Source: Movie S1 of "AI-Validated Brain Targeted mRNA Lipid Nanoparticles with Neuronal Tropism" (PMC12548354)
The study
The authors attach small molecules to the PEG-lipids of mRNA-carrying lipid nanoparticles (LNPs) and test their delivery to brain cells in culture, organoids and mice. One version carries an acetylcholine derivative.

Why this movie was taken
It is part of the tests of how acetylcholine-LNPs interact with cells. HEK293 cells (HEK 293T in the methods) were transfected with AchLightG, a sensor built from an M3 muscarinic acetylcholine receptor with a circularly permuted GFP in an intracellular loop; it is designed to fluoresce more brightly green when an agonist binds. Acetylcholine-LNPs carrying luciferase mRNA, which adds no fluorescent protein, were applied during imaging and not removed. Single panel, green channel, two-photon microscope (960 nm excitation), room temperature. Printed clock 0 to 34 min; distinct frames are probably about 2 min apart. "+ Treatment" marks frames after addition. Scale bar 50 µm. Another movie shows LNPs without the ligand.

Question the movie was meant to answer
Does the sensor's green fluorescence change after acetylcholine-LNPs are added, and if so, when and in which cells?

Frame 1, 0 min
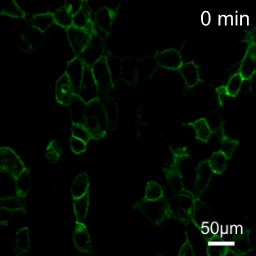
These HEK293 cells carry AchLightG, an M3 muscarinic receptor turned into a reporter of its own shape. When an agonist occupies the pocket within the membrane-spanning helices, the helices should shift, strain the circularly permuted GFP in the intracellular loop and make it fluoresce more. The experiment asks whether an acetylcholine derivative held on a nanoparticle's PEG-lipid can still engage that pocket. The luciferase mRNA cargo makes no fluorescent protein, so it should not add to the signal.

Before treatment, the cells are at baseline. They have delivered much of the sensor to the plasma membrane, where a ligand outside the cell can reach it: thin fluorescent outlines surround mostly dark interiors, and fine processes are labelled too. Contacts between expressing neighbours often look stronger, probably because two membranes lie together there. A few cells also hold sensor inside, including a small ring in one cell of the elongated cluster; this may be receptor in the secretory pathway or in endosomes, which a single frame cannot distinguish. Signal differs widely between cells, most likely from uneven transfection, so a strong outline does not yet mean agonist binding. Each cell's later change from its own baseline will be the useful measure.

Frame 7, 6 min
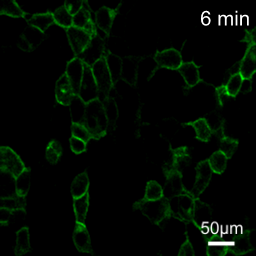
The AchLightG population is already creeping upward before any treatment mark. Over these six minutes membranes in nearly every part of the field strengthen a little in each successive frame, ending about 12% above the start. The cells differ: the linked pair near the strongest expressers gains about 30%, the strongest expressers about 8%, and the cell with the internal ring only about 4%. No treatment is marked, so ligand on the particles is an unlikely cause. Slow changes in laser output or focus, more receptor reaching the membrane, or a drifting chemical state in the dish could do this, and the unequal gains argue against a simple change in laser output alone. The sensor is not visibly bleaching, but this is a rising baseline rather than a flat one, so a later response must exceed the existing climb to count.

The cells remain attached and hold their positions and contacts, with strong expressers staying strong and weak ones weak. In the elongated cluster, the small internal ring now looks like a compact spot, and a few processes and faint neighbouring outlines are clearer. Vesicle movement and small membrane rearrangements could do this, but so could a slight focus drift in so thin an optical section.

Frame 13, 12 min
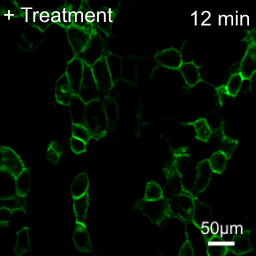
The acetylcholine-LNPs are marked as added at 8 min, and the sensor keeps climbing, somewhat faster than before. Membranes rise in every interval, about 8% from 6 to 8 min, 7% to 10 min and 12% to 12 min, so they now stand nearly half above their starting level. Almost the whole field takes part, but unequally: the angular cell with a side process and the strongest expressers gain clearly, while the cell with the internal ring gains only a little. The first receptors shifting to the agonist-bound shape could explain the faster climb. The case is weak, however, because the climb began before the mark, and in the paper's companion recording, which appears to be the ligand-free particles, whole-field signal swings by 10 to 20% between frames without a lasting rise.

Free agonist should act much faster: a related receptor-based sensor for norepinephrine switches on in about 0.2 s (PMC13615494). A slower start would be plausible here, because particles diffuse far more slowly than acetylcholine and a ligand held on PEG may enter the pocket less readily.

The cells keep their shapes, positions and contacts, so addition caused no obvious damage. The compact internal spot is a ring again, consistent with vesicle movement or focus drift rather than activation.

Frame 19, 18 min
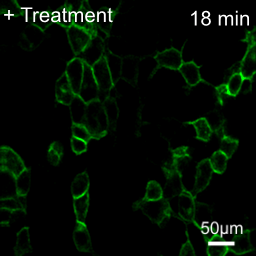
The AchLightG population stops climbing and holds the level it reached at 12 min, about 45% above the start. Ten minutes after the treatment mark there is still no abrupt shift toward the agonist-bound shape. Cells drift in different directions by small amounts: the strongest expressers and their contacts edge up, the angular cell eases slightly, and several outlines in the elongated pair and among faint expressers weaken by up to about a tenth. Because the population does not fall back, the strengthening at 12 min was more than a one-frame flicker. Its early start, before the mark, still prevents reading it as ligand binding.

If a few receptors did respond, they have reached a balance; otherwise the slow change in the baseline has simply levelled off. The particles may still be too few at the membrane, or the PEG-held ligand may rarely enter the pocket. A sensor that has stopped rising therefore does not show that particles fail to bind cells.

Receptor stays mainly at the cell surface, with no obvious build-up of internal spots. The ring in the elongated cluster has become less distinct, which vesicle movement or focus drift could explain. Cells keep their contacts and shapes, with only slight edge movements.

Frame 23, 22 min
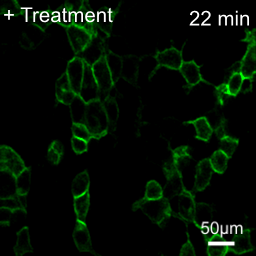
The AchLightG population edges up again, by about 6% from 18 to 22 min, fourteen minutes after the treatment mark. About three quarters of the membrane areas rise in each interval. The strongest expressers gain about 9% and the linked pair beside them about 11%, while the cell with the internal ring and the cells at the edge of the field stay nearly level. A slow build-up of particles engaging receptors would look like this, but so would the baseline drift seen before treatment, which was just as fast. Small changes in focus could contribute, since the cells also shift very slightly and faint internal membrane becomes clearer in places. No large or sudden shift toward the agonist-bound shape has occurred, so either few receptors are engaged or the PEG-held ligand activates them weakly.

The cells are still remodelling their edges. In the linked pair near the strongest expressers, one cell's side process and the small protrusions beneath its neighbour are clearer, while the large cell in the cluster has a crisper lower border. These probably reflect ordinary protrusion and vesicle movement, or the slight focus change. Receptor remains mostly at the surface, with no general internal build-up that would suggest widespread endocytosis.

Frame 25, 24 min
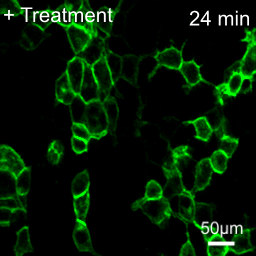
The AchLightG population steps up abruptly for the first time, 16 minutes after the treatment mark. Between 22 and 24 min membrane signal nearly doubles, rising about 87%, in strong and weak expressers, in clusters and in isolated cells, far beyond the slow climb before it. Outlines keep their positions and shapes, so focus drift or cell movement is an unlikely cause. If the receptors shifted together to the agonist-bound shape, ligand must have reached the whole field at about the same time, perhaps through late mixing of particles or release of free ligand, because gradual local accumulation would not look like this. Ligand at a saturating level could also make every cell rise by the same proportion.

The step is strikingly uniform, however. Apart from the strongest membranes, which reach the top of the display range, a single scaling of the 22 min signal predicts nearly every part of the field to within a few per cent, whereas the earlier climb differed more between cells. Internal membranes and cell interiors brighten too, where external ligand should have less access. A change in laser power, detector gain or display scaling would produce exactly this pattern, so the step cannot be assigned to the receptor from these frames alone. Receptor remains mainly at the surface.

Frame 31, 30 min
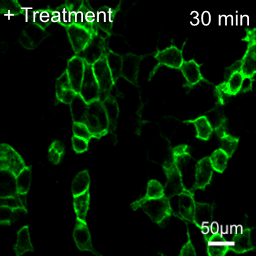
The AchLightG population holds its higher state rather than climbing further. From 24 to 30 min, strong and weak expressers stay near the level reached in the step, with a brief 3% excess at 28 min and small differences between cells. If agonist caused the step, this plateau fits ligand that was never washed away and keeps rebinding, balancing the receptors that release it. Slow particle accumulation would more likely have kept raising the signal, although the strongest membranes are at the top of the display range and could hide some further rise.

Persistence rules out a brief flicker, but it does not separate receptor activation from imaging, because a lasting change in laser power or gain would also produce a plateau.

Receptor stays mainly at the plasma membrane, with no general loss of outlines or build-up of internal spots. Widespread endocytosis is therefore not evident, and related receptor-based sensors are reported not to trigger downstream endocytosis pathways (PMC10272411). Cells keep their contacts, while thin processes and edges shift slightly, probably from ordinary membrane remodelling or focus drift.

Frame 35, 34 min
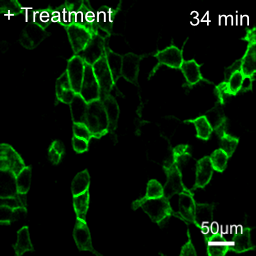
The AchLightG population stays in its raised state to the end of the movie, ten minutes after the step, with no further climb and no general return to the earlier level. From 30 to 34 min it sags by about 4% across most of the field, while strong and weak expressers keep their ranking. Slight bleaching, focus drift or mild loss of agonist-bound receptor could each account for so small a decline. If agonist caused the step, sustained occupancy by ligand left in the dish would explain the plateau, with little visible desensitisation of the sensor.

Receptor still outlines the cells, so there is no sign of mass endocytosis. Attachments and contacts also persist, arguing against gross toxicity over this period.

The movie therefore shows a delayed, field-wide, lasting rise that is compatible with muscarinic receptor engagement but does not prove it. A muscarinic blocker such as atropine, and a constant fluorescent reference in the same cells, would help separate receptor activation from a particle or imaging effect.

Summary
AchLightG is an M3 muscarinic receptor carrying a circularly permuted GFP; agonist in the receptor's pocket should reshape the protein and raise its fluorescence. These HEK293 cells hold most of it at the plasma membrane, within reach of ligand outside, with some on internal membranes. Levels differ between cells, probably reflecting uneven transfection. The signal was already creeping upward before treatment, by about 12% over the first 6 min. The treatment mark appeared at 8 min. The climb continued, somewhat faster, to nearly half above the start at 12 min, held there to 18 min and edged up about 6% more by 22 min. Cells differed in how much they gained. Between 22 and 24 min, strong and weak expressers together rose by about 87%. They stayed raised to 34 min, with a sag of about 4% from 30 min. If agonist caused the step, ligand left in the dish could keep rebinding, with little visible desensitisation. Receptor still outlined the cells, with no mass internalisation, and most cells kept their contacts while remodelling edges. No gross toxicity was visible.

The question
Yes, the sensor's fluorescence increases, in two parts: a slow climb that begins before the treatment mark, and an abrupt near-doubling between the 22 and 24 min frames, about 14 to 16 min after it, which persists at 34 min. Nearly all visibly expressing cells take part in the step, with no distinct responding subset. The movie answers when and where the signal changes clearly, but only partly whether the particles activate the receptor. The companion movie, apparently particles without the ligand, swings by 10 to 20% between frames but ends near its starting level, with no lasting step, which favours a ligand effect. Against that, the step here is late, synchronous, present on internal membranes and so uniform that a single scaling reproduces it to within a few per cent, as a change in laser power, gain or display would do. The frames do not name the treatment, and there is no muscarinic blocker.

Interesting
First, receptor on internal membranes and in cell interiors brightens along with the surface. Permeant ligand, out-of-focus surface signal, an intracellular pH rise acting on the GFP, or an imaging change could explain this. The brightening is clear; its cause is uncertain. Compare surface and internal fold changes against a pH sensor, a binding-dead AchLightG and a constant fluorescent reference.

Second, cells across the field step within one frame interval despite a long lag, and on top of a drift that started before treatment. Late mixing or release of free ligand is possible, but speculative. Record a longer untreated baseline, image every second, track dye-labelled particles, and compare whole particles with particle-free filtrate and free agonist.

Third, some cells reshape: the oval cell beside a round neighbour draws in its lower tail, and the broad cell beneath a dome-shaped neighbour gains a more defined side process. Much of this precedes the step, so ordinary motility or focus drift is likelier than muscarinic signalling. Volume imaging with vehicle, atropine or Rho-kinase inhibition would test it.

